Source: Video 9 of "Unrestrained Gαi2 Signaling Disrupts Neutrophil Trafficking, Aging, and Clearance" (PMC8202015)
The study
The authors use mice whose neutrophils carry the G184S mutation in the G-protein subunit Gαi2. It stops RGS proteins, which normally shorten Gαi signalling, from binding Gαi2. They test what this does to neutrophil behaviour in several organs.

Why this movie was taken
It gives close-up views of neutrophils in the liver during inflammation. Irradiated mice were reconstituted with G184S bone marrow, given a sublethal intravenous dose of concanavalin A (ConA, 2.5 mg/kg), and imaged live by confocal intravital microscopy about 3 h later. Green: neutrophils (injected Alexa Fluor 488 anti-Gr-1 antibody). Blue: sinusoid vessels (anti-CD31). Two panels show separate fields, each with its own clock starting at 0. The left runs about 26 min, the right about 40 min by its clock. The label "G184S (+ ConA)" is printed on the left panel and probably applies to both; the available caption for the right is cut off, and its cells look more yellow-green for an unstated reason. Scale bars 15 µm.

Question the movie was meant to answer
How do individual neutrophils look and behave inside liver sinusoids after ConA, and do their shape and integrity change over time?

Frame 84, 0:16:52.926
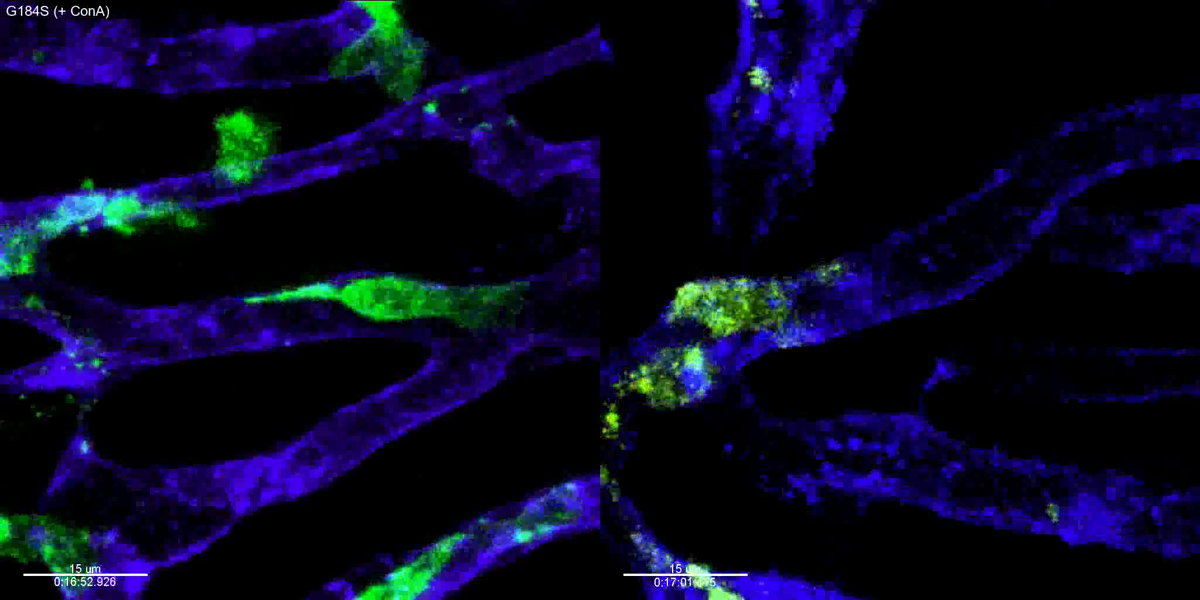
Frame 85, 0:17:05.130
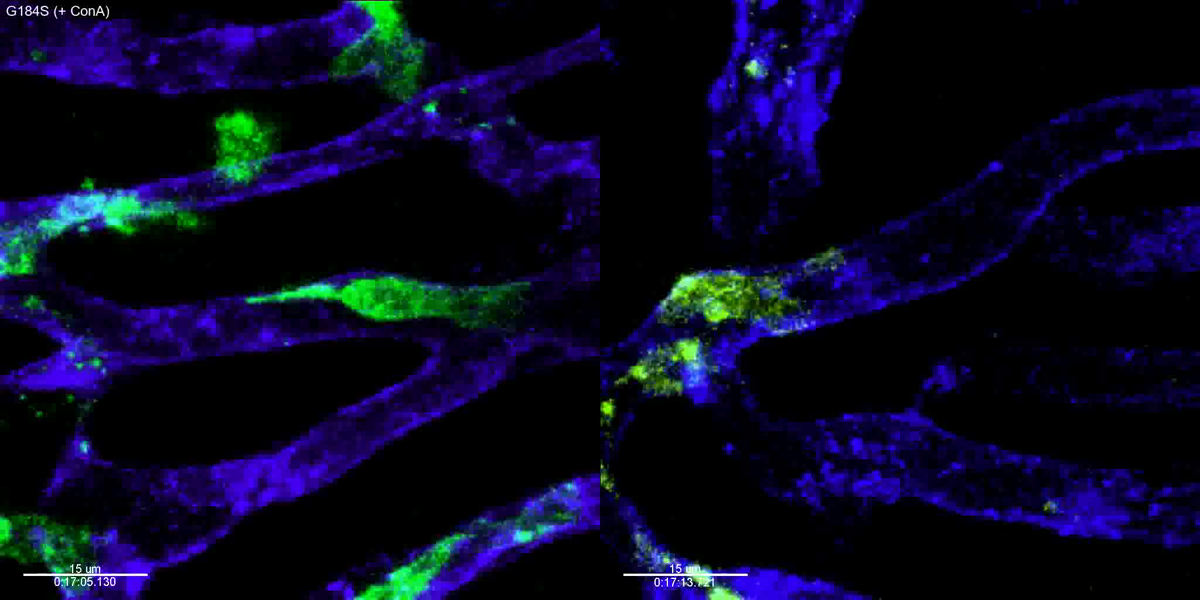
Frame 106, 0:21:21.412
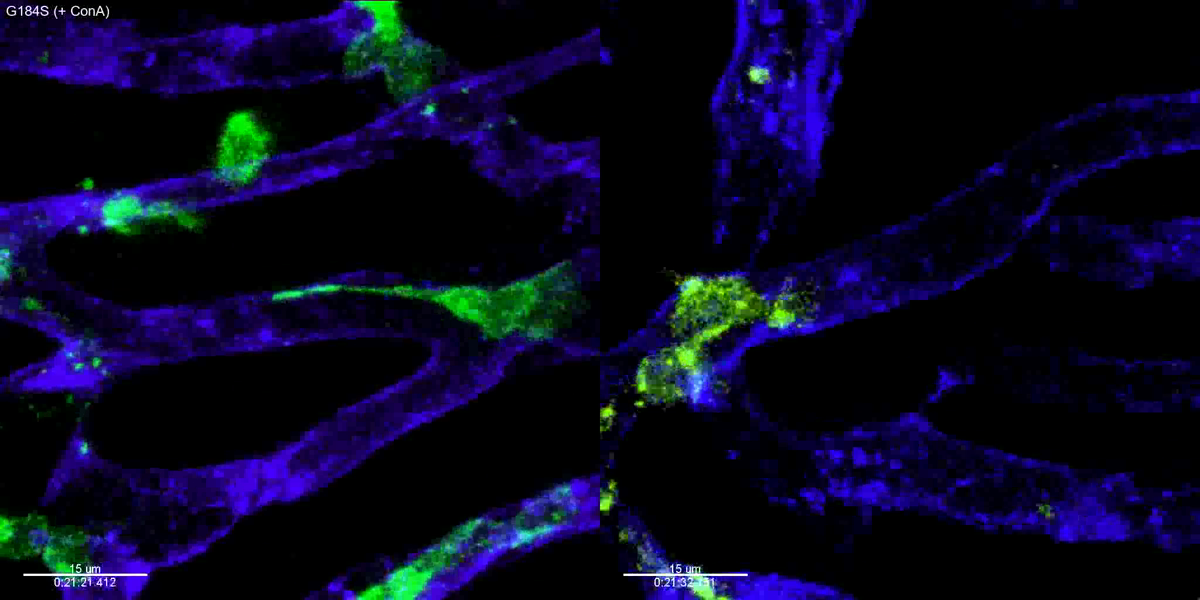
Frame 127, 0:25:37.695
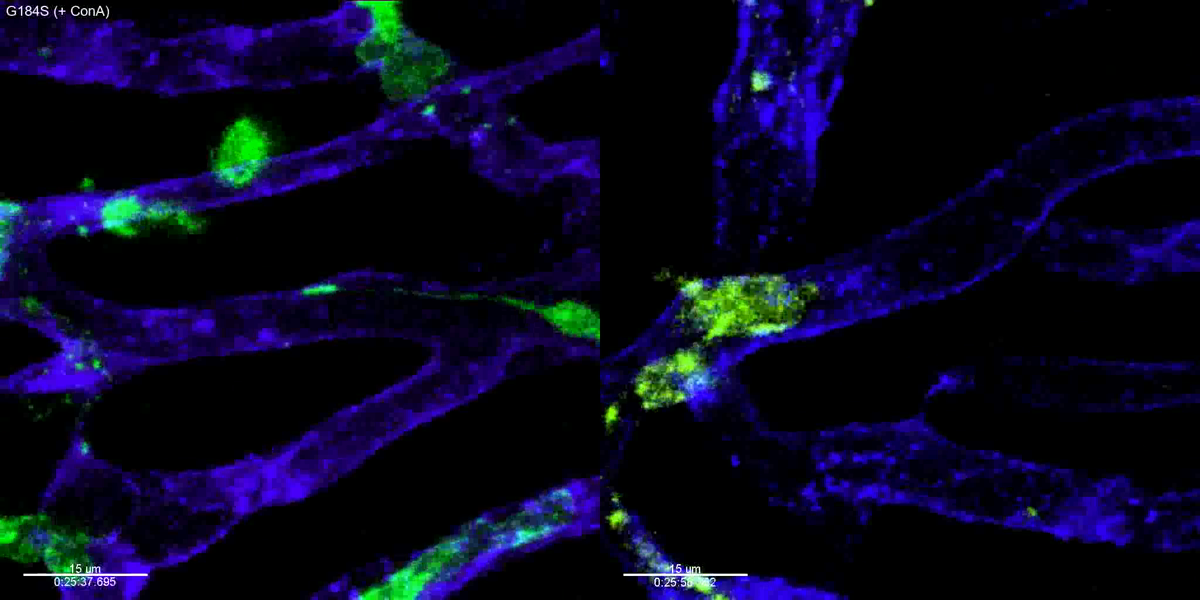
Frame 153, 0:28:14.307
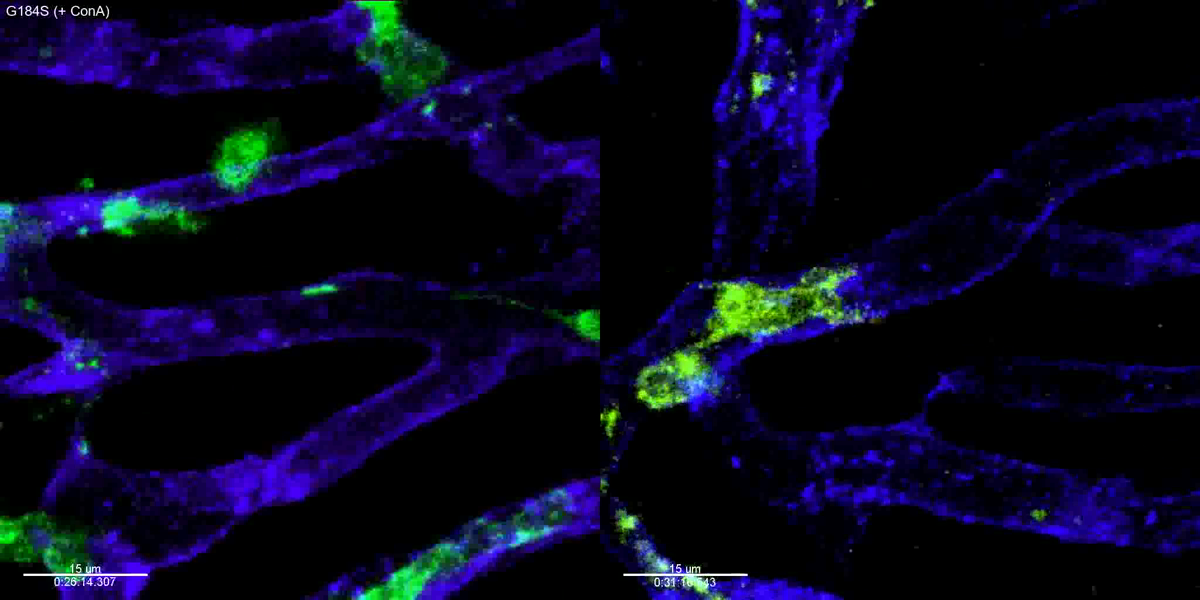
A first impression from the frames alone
Crawling neutrophil apparently loses its tail tip and moves on without an obvious jump. Seen: the tail is pulled into a tether nearly 30 µm long. A gap appears behind its free end, which retreats about 7 µm while the body moves 3-4 µm, and a piece about 4 µm long stays fixed on the wall. Inference: a rear adhesion outlasted the membrane tether, so a living cell shed a piece. The retreat takes tens of seconds, slower than expected for simple elastic recoil, so the tether may be drawn in actively or the remaining strand may be thinning below detection. This could account for some small Gr-1 objects without cell death. If prolonged Gαi2 signalling delays integrin release, it would link the mutation to fragmentation, but this movie has no wild-type cell.

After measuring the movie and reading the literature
Crawling neutrophil leaves its tail tip behind
One white blood cell crawling in a liver capillary stretches a long thin tail, the tail appears to part close to its stuck tip, and the cell moves on leaving a piece about 4.6 µm long on the wall; the paper's own video legend already says so, and one normal cell in a companion video does much the same.

What could not be tested comes first: no adhesion molecule, death marker or depth series is available, and rupture rates were not measured in either genotype. What follows rests on one cell here and one in a companion movie.

A G184S neutrophil crawls rightward through a sinusoid of a ConA-treated liver, trailing a tail stuck to the wall. As the body advances, the tail's free end shortens by about 5.7 µm, leaving a bright piece about 4.6 µm long joined to the body by a thin strand. The connection weakens over minutes, and from frame 127 no path above background links piece and body. The strand's loose end retreats about 10 µm while the body moves 4.4 µm. The stretch ahead of the loose end keeps its brightness, which favours a break over uniform thinning.

Several measurements count against certainty. The link also dipped to background at frame 121 and recovered, and another gap opened and closed at frames 123-125. The stationary piece loses about a quarter of its area and signal. The panel freezes at about frame 130, leaving about three real time points after the break, so lasting separation is not shown. New images come about every 20 s, too slow to judge recoil or a jump.

A stuck rear is the simplest mechanism but is inferred. The link to the mutation gains no support. In Video 8 one wild-type neutrophil draws out a tail and sheds a piece, its connection falling from 46 to 4 by frame 64 and to 0-2 by frame 120; platelets crowd that tail, so the setting differs. A second wild-type piece I had first counted may still be attached and is withdrawn. I saw no clear rupture among about 20 mutant neutrophils in sampled frames of Video 8. Mutant signalling is not required; an effect on frequency remains possible.

The event is not new. The Video 9 legend states that this cell 'elongates, and breaks off a small fragment'. Figure 6B plots fragments and elongations, higher in G184S, as are neutrophil numbers, and Supplementary Figure 7B shows the excess without ConA. The Discussion leaves the cause open. Elsewhere, crawling neutrophils with poor de-adhesion form tethers and deposit more fragments, and detached uropods are known as trails. What is left is the timing of one break and a question: do mutant cells break tails more often per crawling cell?

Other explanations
1) Strand thins below detection without breaking (about 13%). For: path already 8-12 by frame 113-120; transient gaps. Against: the end recedes in order while the stretch ahead keeps its brightness.

2) Focus change or drift (about 2%). Against: stable registration and channel means; depth itself is not visible.

3) Separate pre-existing object. Excluded: no green at the site in frame 1 (mean 1, frames 1 and 20), and the piece is continuous with the tail earlier.

4) Active reeling-in versus elastic recoil. Cannot tell at about 20 s sampling. The missing jump is uninformative; the jump in PMC4928115 is for cells rolling in flow.

5) Injected anti-CD31 hinders rear release. CD31 sits at the uropod and its loss lengthens uropods; anti-CD31 clone 390 is listed. The tip shows blue 93-122 against 20-32 in the body, but blue stays at 63-80 in the strip the tip vacated, so it is mostly wall label. Untested; no movie without the antibody.

6) Mutation-specific defect. Not supported: 1 WT event, 0 clear further events in Video 8 G184S.

7) Cell death or NETosis. Unlikely from compact motile body; no death marker.

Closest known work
Nearest: PMC8202015 (source, passages opened): same event, same cell; lacks kinetics and mechanism.

Nearest elsewhere: PMC13694715 (GPR84, passages opened): crawling neutrophils in cremaster venules form tethers with a rear contact point and deposit fragments in WT, more fragments in knockouts, read as poor de-adhesion. Differs in organ and gene.

PMC7806483 (passages opened): elongated uropods detach as trails; integrins needed; generation filmed in vitro.

PMC10897202 (passages opened): polarized neutrophils crawling in liver vessels release vesicles in real time; endotoxemia.

PMC8230032 (passages opened): tethers of rolling neutrophils break and leave ENDS.

PMC4928115 (passages opened): tether break and microjump in flow chambers.

PMC10431918 (passages opened): CD31 and uropod detachment.

Hyun 2012 and Lim 2015 are cited there, not opened.

Left as new: only timing and size of one break, and one WT example the passages read do not mention.

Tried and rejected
Drift or focus. Pre-existing particle. CD31-rich tip as cell-borne label: blue stays on the wall. Body jump: the rear edge seems to speed up from frame 121, but it depends on body rounding and 20 s sampling. A second WT piece at frame 136, which I first counted, is withdrawn: its path to the body stays at 9-15 in frames 160-196 against a control of 0-1, so it may still be attached. Video 8 G184S: a fragment beside a neutrophil predates the movie and is not counted. First crop missed the tail; first connectivity run in the main movie had no body seed in early frames and was redone.

